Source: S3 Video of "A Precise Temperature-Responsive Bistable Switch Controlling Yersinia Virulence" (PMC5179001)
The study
The authors follow expression of rovA, the gene for the virulence regulator RovA, in single cells of the gut pathogen Yersinia pseudotuberculosis at different temperatures. RovA was already known to activate its own gene at moderate temperatures (20-25°C) and to lose DNA binding and be degraded at 37°C.

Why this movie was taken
It follows living bacteria and their descendants at 32°C, between those temperatures. The bacteria (apparently wild-type YPIII) carry the rovA promoter fused to egfp-LVA, a bright but short-lived green fluorescent protein, so green reports recent rovA promoter activity and can fade. Cells lie under a thin LB-agar block. One field, starting with three cell doublets; green fluorescence is overlaid on a grey phase-contrast image that shows all cells. 40x oil objective; one frame every 12 min, 348 min in total; clock printed as h:min:s. No scale bar is given.

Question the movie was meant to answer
How does rovA promoter activity in individual bacteria and their descendants behave over time at a constant 32°C, and does it differ between cells or lineages?

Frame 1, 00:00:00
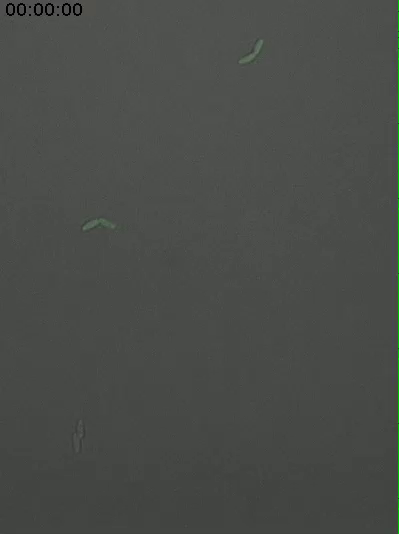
Each Yersinia pseudotuberculosis rod carries a thermometer wired into its own feedback loop. RovA is known from other work to activate its own gene and that of the adhesin invasin, helping the bacterium enter the gut lining early in infection. Warmth weakens RovA's DNA binding and exposes it to proteolysis, so the loop runs at 20-25°C and collapses at 37°C. At 32°C RovA should be only partly disabled, and positive feedback could then amplify small differences in RovA level, letting genetically identical cells settle ON or OFF. The movie asks whether they do, and whether descendants inherit the state. EGFP-LVA carries a tag that sends it to the cell's proteases, so its level reflects the balance of recent synthesis against degradation and dilution by growth.

The founders already differ. Both cells of the upper and middle doublets hold modest EGFP-LVA, so their rovA promoters were recently active, whereas the lowest doublet shows none above background, although phase contrast reveals two rods. Partners within each doublet, probably sisters still joined after division, broadly match, as expected if they shared a mother's cytoplasm. One frame cannot separate stable states from passing fluctuations or remnants of earlier culture conditions.

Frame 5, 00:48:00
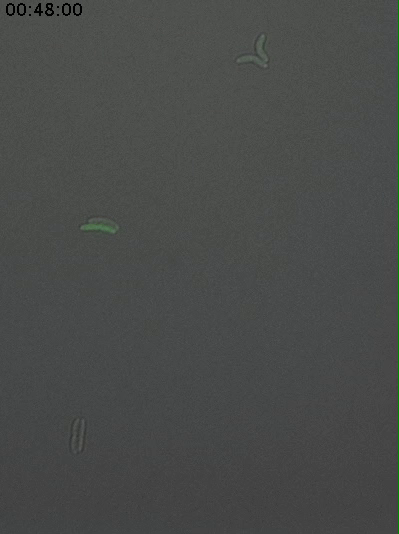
The middle pair has split into two expression states: one rod now makes EGFP-LVA faster than it loses it, while its probable sister has faded almost to background. Since the brighter rod grew to nearly twice its length and still gained signal, its rovA promoter must be actively firing, and leftover reporter alone cannot explain it. The divergence builds gradually, becoming clear by about 36 min as the rods slide side by side. Both share the same patch of agar, so the cause is probably internal, such as unequal RovA amplified by positive feedback, though a transcriptional burst would look similar this early.

The upper pair has dimmed while elongating, consistent with weak synthesis being outpaced by proteolysis and dilution. The lowest pair elongates just as well without detectable reporter, so its silence does not reflect arrested growth. No rod has clearly completed a division, so inheritance remains untested. The earlier match between middle partners was therefore short-lived.

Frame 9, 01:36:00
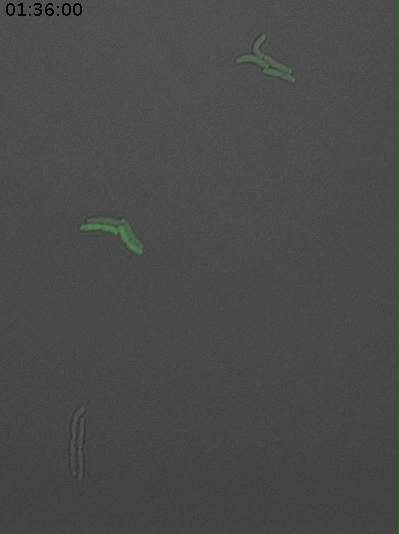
The middle ON cell passes its state through a division: it pinches in two between about 1:00 and 1:12, and both daughters stay brightly EGFP-LVA-positive. Their combined length doubles over the interval, yet the reporter becomes about half as bright again before levelling off. Dilution and proteolysis should have more than halved it, so both must still be firing the rovA promoter. The dim partner also divides, leaving dim daughters pressed against bright ones. This persistence weakens the earlier idea of a brief burst. Inherited RovA re-arming its own gene could explain it, though one generation might also reflect other shared cytoplasmic factors.

The upper pair has become four cells, all weakly positive. Its earlier fading has reversed: from about 1:00 to 1:36 the reporter rises to nearly twice its former level while the cells keep growing, so these promoters have also stepped up synthesis, though they remain far below the bright middle branch. The lowest pair has also roughly doubled in length and constricts at midcell, still without detectable reporter. Bright and silent lineages grow at similar rates, so unequal dilution cannot explain their difference.

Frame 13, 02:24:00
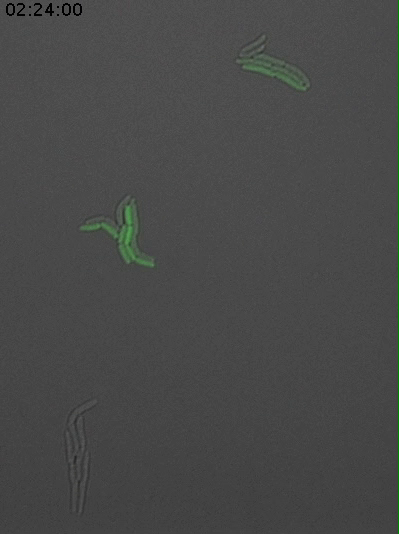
The weakly expressing upper lineage is now splitting as the middle pair did. Its shared rise has given way to divergence: rods along one flank keep gaining EGFP-LVA while still elongating, so their rovA promoters must be synthesising faster than reporter is lost, whereas the two rods at the opposite end fade almost to background and those along the other flank change little. The weak state was probably transitional, with small RovA differences pushing relatives toward higher or lower expression, although random promoter bursts remain possible. EGFP needs time to mature, so the changes in transcription probably began before they became visible.

In the middle group, the bright branch divides again and its descendants stay positive, though unequally bright; the dim branch stays dim even where pressed against them. That second generation strengthens the case for an inherited state and argues against a locally shared signal. The lowest lineage keeps multiplying without detectable reporter, so its OFF state is also passed on.

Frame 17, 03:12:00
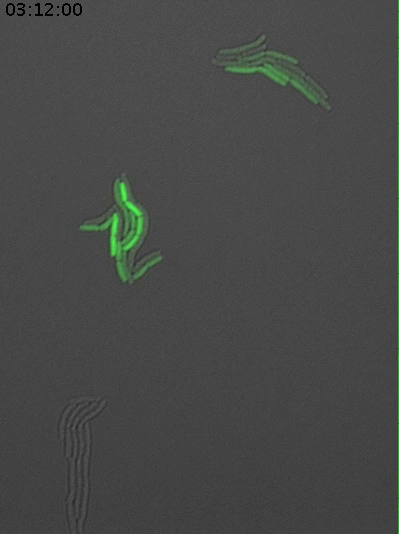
The ON lineage is itself diverging, and the dim branch is no longer silent. In the middle group, a chain of bright-branch rods and one rod on the opposite flank brighten two- to fourfold from 2:24, to the strongest EGFP-LVA yet. They do so while elongating, so their promoters must have stepped up synthesis. Other bright-branch rods, including one lying against this chain, gain much less, and one at the group's lower end fades to about half. Bright-branch descendants thus inherit a tendency to express rovA, not a fixed level. Meanwhile a long descendant of the dim partner, lying between the flank rod and the chain, gains reporter several-fold, mostly after 2:48, although it remains far below them. Neighbours changing in different directions rule out a general imaging change. RovA feedback probably amplifies small differences after division, though bursts could add to the spread.

In the upper group, expression continues to rise along the flank, but one of the nearly silent end rods now regains weak reporter. Low expression there is therefore reversible. The lowest lineage keeps growing without detectable reporter, so its OFF state is the most stable so far.

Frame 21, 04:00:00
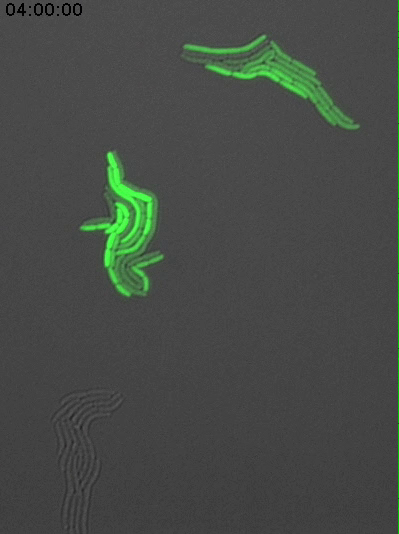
Descendants of the dim middle partner now join the step-up in rovA transcription. The dim-branch rod that had begun to gain reporter by 3:12 brightens about threefold while dividing, and forms a bright arc inside the outer chain. Its promoter must have switched on, since growth and proteolysis should have lowered EGFP-LVA. The OFF tendency inherited over earlier divisions was thus reversible. Bright-branch rods against the chain and most at the lower end also gain, but moderately. Dim rods persist along the outer edge, where some faint signal may be glow from neighbours.

In the upper group, the end rod that had regained weak reporter brightens about sixfold, climbing steadily to a strongly positive state. It grows to four or five times the length of a newborn rod without a clear division, so it appears to be filamenting, yet the rods beside it stay near background. Switching remains a cell-by-cell event.

This broad rise suggests a shared influence, perhaps crowding or nutrient change, layered on inherited state. The lowest lineage keeps multiplying without detectable reporter, so any such cue is insufficient there; a defective or lost reporter cannot be excluded.

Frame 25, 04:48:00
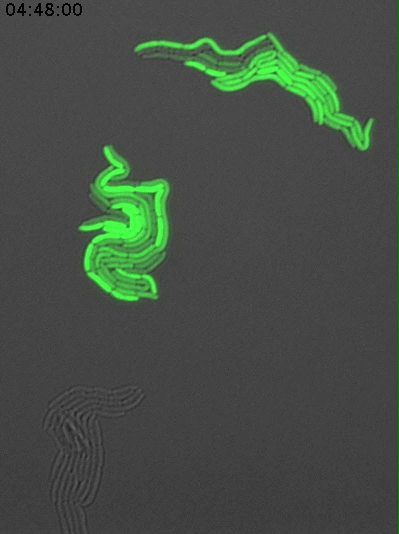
Expression states are changing places in the middle group, while most upper descendants simply climb. In the middle group, the inner hook of rods intensifies until the display nearly saturates, hiding further differences there. The arc inside the outer chain, which came from the dim partner and had switched on by 4:00, peaks at about 4:12 and then loses about a quarter of its EGFP-LVA, so its activation was not a lasting re-arming. Rods projecting near the lower end fade too. In the opposite direction, other dim-branch rods running along the outside of the chain roughly double their reporter while elongating, so they must be firing their promoters harder. Rises and dips within one branch suggest fluctuating RovA feedback, or bursts, around an inherited bias.

In the upper group, the branch away from the dim rods brightens steadily while elongating, so its rovA promoters must outpace proteolysis and dilution. The strand that switched on late has divided at least once. It stays strongly positive as it lengthens and buckles, yet the rods beside it remain dim, with slight gains in some.

The lowest lineage crowds and buckles too, still without detectable reporter, so crowding alone does not activate rovA.

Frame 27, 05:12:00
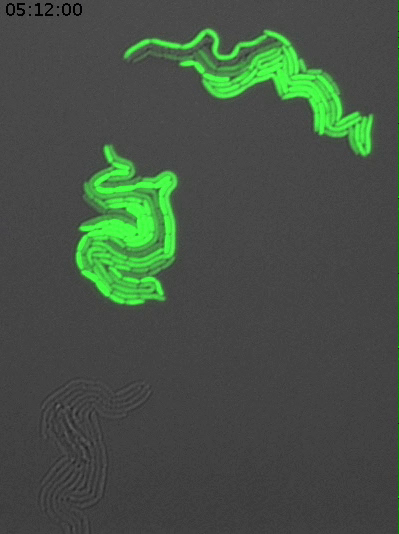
Rods of the formerly dim middle branch complete a switch to high expression. Those running along the outside of the bright chain gain EGFP-LVA over both 12-min steps until they nearly match it. They elongate as they brighten and form a distinct row of their own, so promoter firing must be responsible rather than glow from the chain. A strand against the inner hook, probably of the same branch, has also brightened into it, while the hook expands by growth and division near display saturation. Rods in the lower folds regain reporter too, but the arc between hook and chain stays low. Dim expression lasted several generations here, yet it could be reversed, which fits fluctuating RovA feedback or promoter bursts around an inherited bias.

The upper lineage is now mostly in the high-expression state: the branch away from the dim rods brightens again, and the fan of rods at its far tip catches up while lengthening, so synthesis still outpaces proteolysis and dilution. At the opposite end, the late-switching strand stays strongly positive as its growth throws it into a tighter loop. The rods along it remain dim, one or two gaining slightly, so adjacent relatives keep separate rovA states.

The lowest lineage buckles further as it grows, still without detectable reporter.

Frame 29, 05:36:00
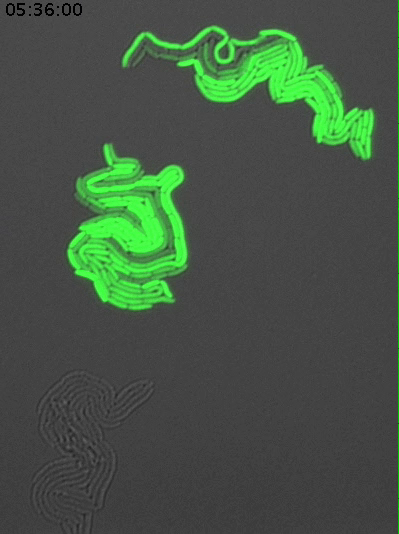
The descendants now mostly keep their rovA states as they grow, so expression patterns are stretched by growth more than rewritten. In the middle group, the inner hook and outer chain lengthen without visibly losing EGFP-LVA, and the formerly dim rods outside the chain reach the same brightness, making it a double bright row. Continued promoter firing probably offsets proteolysis and dilution, though display saturation could hide a modest decline. The arc between hook and chain lengthens too but stays low, so it is growing normally with weak rovA activity, and neither bright neighbour has switched it on again. Some rods in the lower folds gain a little more reporter, so slow drift continues within this lineage.

In the upper group, the far branch stays strongly positive. The late-switching strand, pushed by growth into a nearly closed loop, also remains bright beside rods that are still dim.

The lowest lineage packs more tightly with no detectable reporter. At 32°C, then, these bacteria show neither uniform expression nor fixed inheritance: state is biased by ancestry yet can shift over generations, consistent with weakened RovA feedback. Three founder doublets cannot establish true bistability.

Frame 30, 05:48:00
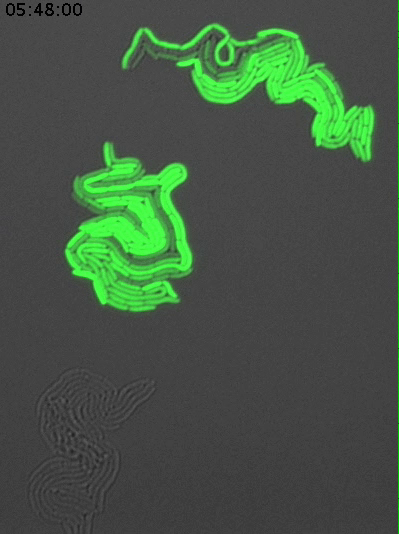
The rovA expression pattern holds over this last 12-min step, as expected in what is probably only a fraction of a generation. The middle group spreads outward as its rods elongate, and the inner hook and outer chain stay strongly EGFP-LVA-positive. The arc squeezed between them remains weak. Proteolysis and dilution would have removed only part of the reporter in so short a time, so continued promoter firing is likely but cannot be proven here, especially near display saturation.

In the upper group, the late-switching strand stays bright along its loop beside dim relatives, and the far branch remains strongly positive. The lowest lineage still has no detectable reporter after nearly six hours of growth.

Descendants at a constant 32°C therefore end in markedly different states, patterned by ancestry but not fixed by it. Partly disabled RovA feedback could produce this, although RovA itself was not measured, and a reporter fault in the silent lineage remains possible.

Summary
RovA activates its own gene, and warmth weakens its DNA binding and stability, so at 32°C this loop should be only partly disabled. EGFP-LVA reports the balance of recent rovA promoter activity against proteolysis and dilution. At 0:00 the upper and middle doublets were weakly positive and the lowest had no detectable reporter. By 0:48 the middle partners had diverged. The bright rod divided at about 1:00-1:12 and both daughters stayed bright, while the dim partner's daughters stayed dim. The upper lineage dimmed, rose again from about 1:00, then split by 2:24 into a brightening flank and fading end rods. One nearly silent end rod became strongly positive by 4:00 as it grew into a filament. The dim middle branch did not stay OFF: one rod in it switched on between about 2:48 and 4:00 and partly faded after 4:12, and others outside the bright chain rose from about 4:00 to match it by 5:24. By 5:48 mostly bright microcolonies still contained dim strands. The lowest lineage multiplied throughout without detectable reporter. RovA feedback probably contributes to these differences, but RovA itself was not measured.

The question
Partly answered. rovA promoter activity is neither constant nor uniform at 32°C: it differs between lineages and between close relatives sharing the same surroundings. Daughters usually resemble each other, as at 1:36, and the middle pair's bright and dim branches stayed distinct for about two hours (0:48-2:48), so expression is biased by ancestry. It is not fixed. The upper lineage went from weak at 1:36 to mostly strong by 5:12, and dim-partner descendants switched on, one of them partly reversing, while a bright-branch rod beside the chain probably ended dimmer than several of them. Three founder doublets, display saturation and a possibly faulty reporter in the silent lineage leave true bistability, switching rates and the dependence on 32°C unresolved.

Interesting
1. The two positive microcolonies, although separated, brighten over much the same period (2:48-4:48). A shared cue such as nutrient depletion, or slow temperature drift, may raise the chance of activation. In the companion S2 movie, however, one microcolony fades while another is still gaining, so any shared cue is not decisive. Moderately sure of the timing, unsure of the cause. Test with constant medium perfusion, logged temperature and a constitutive reporter.

2. The late-switching upper strand was a filament: it grew about fivefold, to well over twice the length at which its neighbours divide, before a clear division site appeared at about 4:12-4:24, and it switched on during that time. Fairly sure of the delayed division, though brightness could hide a faint septum; unsure of any causal link to rovA. Test with membrane and DNA dyes and by blocking division.

3. The silent lineage grew about as fast as the bright middle one (each covered roughly 4.5 times more area at 2:48 than at 0:48, before the silent one reached the edge of the field), so strong expression carries no obvious growth cost here. Fairly sure growth is not grossly different; a small cost could be missed. In the companion S1 movie a founder without detectable reporter switched on within an hour, so an OFF start need not last. Test by measuring single-cell growth rates across many lineages, then recover silent cells, check the reporter is intact and shift them to 25°C.

